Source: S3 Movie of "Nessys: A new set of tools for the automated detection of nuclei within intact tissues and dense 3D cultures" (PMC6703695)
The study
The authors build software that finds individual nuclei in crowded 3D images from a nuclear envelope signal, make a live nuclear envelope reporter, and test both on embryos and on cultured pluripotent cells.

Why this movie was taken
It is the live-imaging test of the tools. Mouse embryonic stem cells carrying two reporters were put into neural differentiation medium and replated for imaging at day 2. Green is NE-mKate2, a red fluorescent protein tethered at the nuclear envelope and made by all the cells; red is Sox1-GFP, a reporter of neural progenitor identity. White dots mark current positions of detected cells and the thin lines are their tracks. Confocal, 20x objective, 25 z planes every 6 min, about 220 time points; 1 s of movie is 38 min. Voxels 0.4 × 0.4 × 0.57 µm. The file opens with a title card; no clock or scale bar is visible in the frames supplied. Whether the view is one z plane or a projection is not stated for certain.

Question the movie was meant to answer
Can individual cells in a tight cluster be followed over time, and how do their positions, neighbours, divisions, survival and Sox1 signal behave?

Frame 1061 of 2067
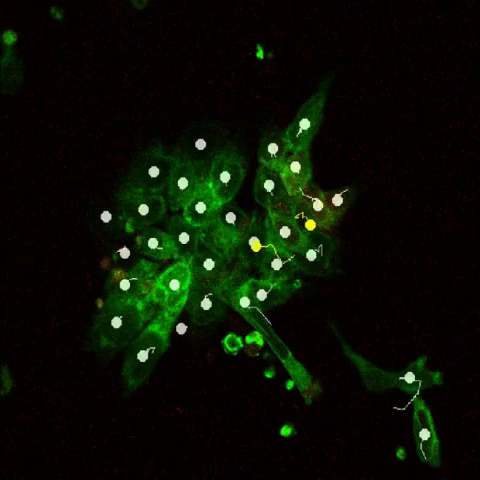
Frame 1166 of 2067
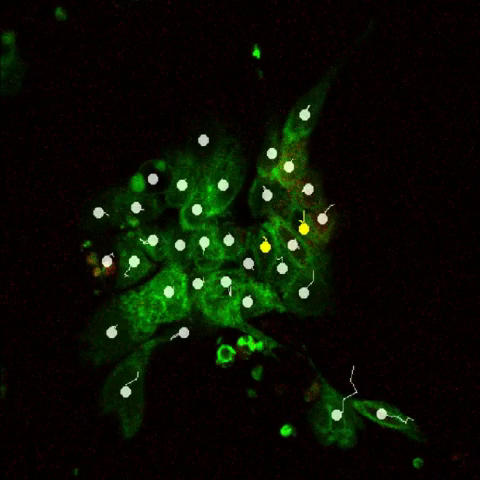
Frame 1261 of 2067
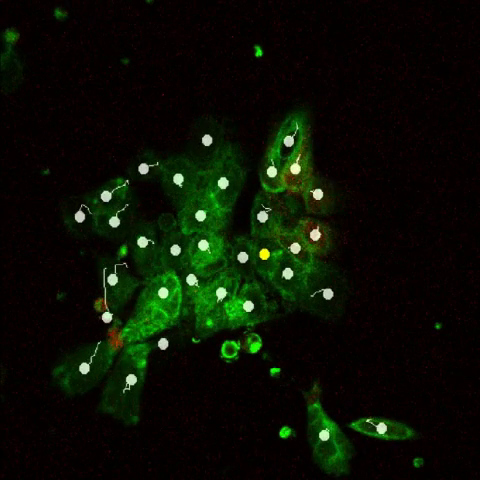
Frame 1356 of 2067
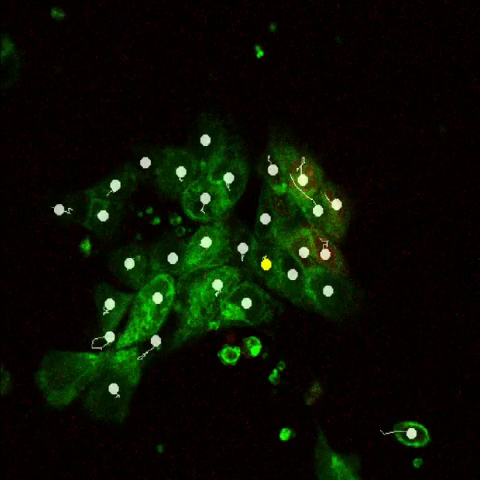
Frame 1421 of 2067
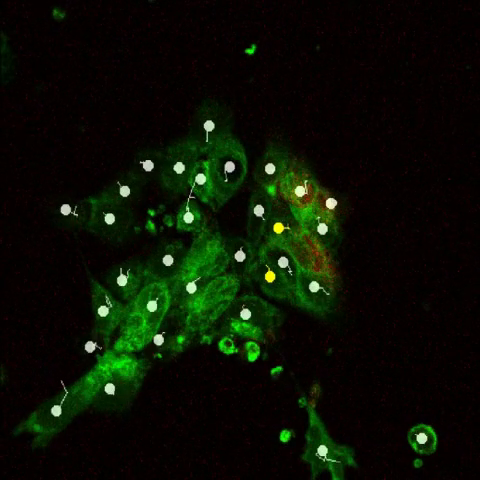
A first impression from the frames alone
The emigrant returns along ground left by another cell's retracted tail. Seen: the recruited chain cell leaves a grainy deposit when its tail retracts by 1166. The emigrant's trailing process then points to or meets that deposit at 1181-1299, the deposit stays when the cell withdraws at 1356, and the emigrant approaches it again at 1417. By 1476-1535 the emigrant spans this region toward the colony, close to the old tail's line. Known: migrating cells can leave retraction fibres, migrasomes and matrix that guide others. Inference: the deposit and footprint may act as an adhesive track, making the reversals path reuse rather than random wandering. Attraction to the nearest colony cell is a simpler alternative.

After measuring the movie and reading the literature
Wandering cell rejoins colony past old debris patch
One cell that left a stem-cell colony came back past a fixed patch that cells' tails had touched, but the patch was there from the first image and was not left by another cell's tail, and one return cannot show what guided it.

The first reader proposed that a cell which had left the colony came back along material shed by another cell's retracting tail. There is one such cell and one return in one movie. The tests that would identify a guide, namely removing the patch, labelling matrix and following more returning cells, cannot be run here. What can be tested goes against the proposed trail.

The emigrant leaves the lower right of the colony, meets a lone cell and turns back. By frames 1157-1165 its rear tip reaches a grainy patch just as the chain cell's tail lets go. It stays there until about 1321, slips off, touches the patch again at 1397-1417 and has joined the colony by 1481.

The patch is old. It sits on a small clump at frame 65, before the chain cell's tail exists, and holds its place in 19 of 19 samples over about 21 hours. Its colour sets it apart from the emigrant and from two other debris bodies. It is probably dead material on the dish, which is an inference. The beaded thread is the emigrant's own trailing fibre; it sweeps aside and fades by about frame 1225, and nothing labelled lies on the later bridge line until a new process appears.

Overlap with old ground is partial: 45% of the bridge on chain-cell ground, 29% on the final tail lane, none on the outbound ground. Swinging the bridge by 5 to 15 degrees one way gives 69 to 81%; 10 degrees or more the other way gives almost none. The reporter would not show matrix, so an invisible footprint is not excluded.

Two results count against my own account of simple return to the nearest edge. On the first leg the tip heads for the patch, about 10 to 14 degrees away from the nearest edge; only afterwards does it head for that edge. And contact with debris is common near cells: the patch is touched in 82 of 85 sampled time points, the highest of the sites counted, but debris beside the colony reaches 31 of 53. I have lowered my confidence to 0.6.

The paper shows this corner after the return in Fig 7A and a long track in Fig 7B, without comment on the excursion. Footprint-guided migration is already published. What remains is a single description of an old patch touched by two tails in turn, cause unknown.

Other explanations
1. The patch, or the emigrant's own earlier tether at it, directs the first part of the return. For: first-leg heading about 100 degrees with the patch at 99-101; second contact at 1397-1417. Against: one event; a 10-14 degree difference is small; the tip then passes left of the patch; the cell's own labelled fibre had gone. About 0.2.
2. Reuse of the other cell's tail footprint (the first reader's idea). For: 45% of the bridge lies on old tail ground; unlabelled matrix is possible. Against: the visible deposit predates the tail; no labelled line persists; small rotations give up to 81%. About 0.1.
3. Random persistent walk with a chance return. For: one event, several reversals. Not separable at n = 1. About 0.07.
4. Imaging or tracking artefact. Against: cell and patch are plain in raw pixels; repeats and drift checked. About 0.03.

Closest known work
Nearest for the tested idea: PMC8257581 (passages read). MDCK, Caco2 and RPE1 cells leave footprints (fibronectin and laminin shown) favouring visited ground, including ground conditioned by other cells. Same: path reuse and reversals. Differs: controlled substrates and many cells; here no matrix label, one cell, partial overlap.
PMC10431708 (passages read): fibroblasts leave membrane tracks on glass, stable for days, that cancer cells follow. Differs: here the visible deposit predates the tail and the only visible fibre fades.
Nearest for the preferred account: PMC5428844 (passages read), on isolated and paired human embryonic stem cells; it cites earlier work that closer cells (under about 150 micrometres) move in a more directed way. Differs: human, undifferentiated.
PMC13026904 (passages read): endothelial cells seem drawn to placed apoptotic cells. Differs: cell type, placed cells.
PMC11473597 and PMC9786993 (listing only): migrasome reviews.
Left as new: only an untested, single-case description of one fixed patch touched by two tails in turn.

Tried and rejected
A brightest-red search in a wide box jumped to other objects in several frames and was replaced by a windowed time-median centroid. A straight-bridge null used a different window from the observed bridge; in it, bridges at 103-115 degrees gave 86-96% overlap with chain ground and those at 127-130 degrees 0%. It was replaced by rotating the observed bridge. Bearings to the nearest edge from the cell centroid at 1397-1449 alone were selective; earlier centroid bearings (1301-1373) were 92-94 degrees, and the step-by-step tip test replaced them. A single control speck was replaced by all persistent debris sites. The fibre profile detects the fibre at 1165-1197 and the process at 1421-1449, so its blank interval is informative for labelled material only. A comparison with random persistent paths was not run: one return gives no power. Pixels are not converted to micrometres because display scaling is not stated. Searches for debris or fixed anchors holding tails gave no direct match.

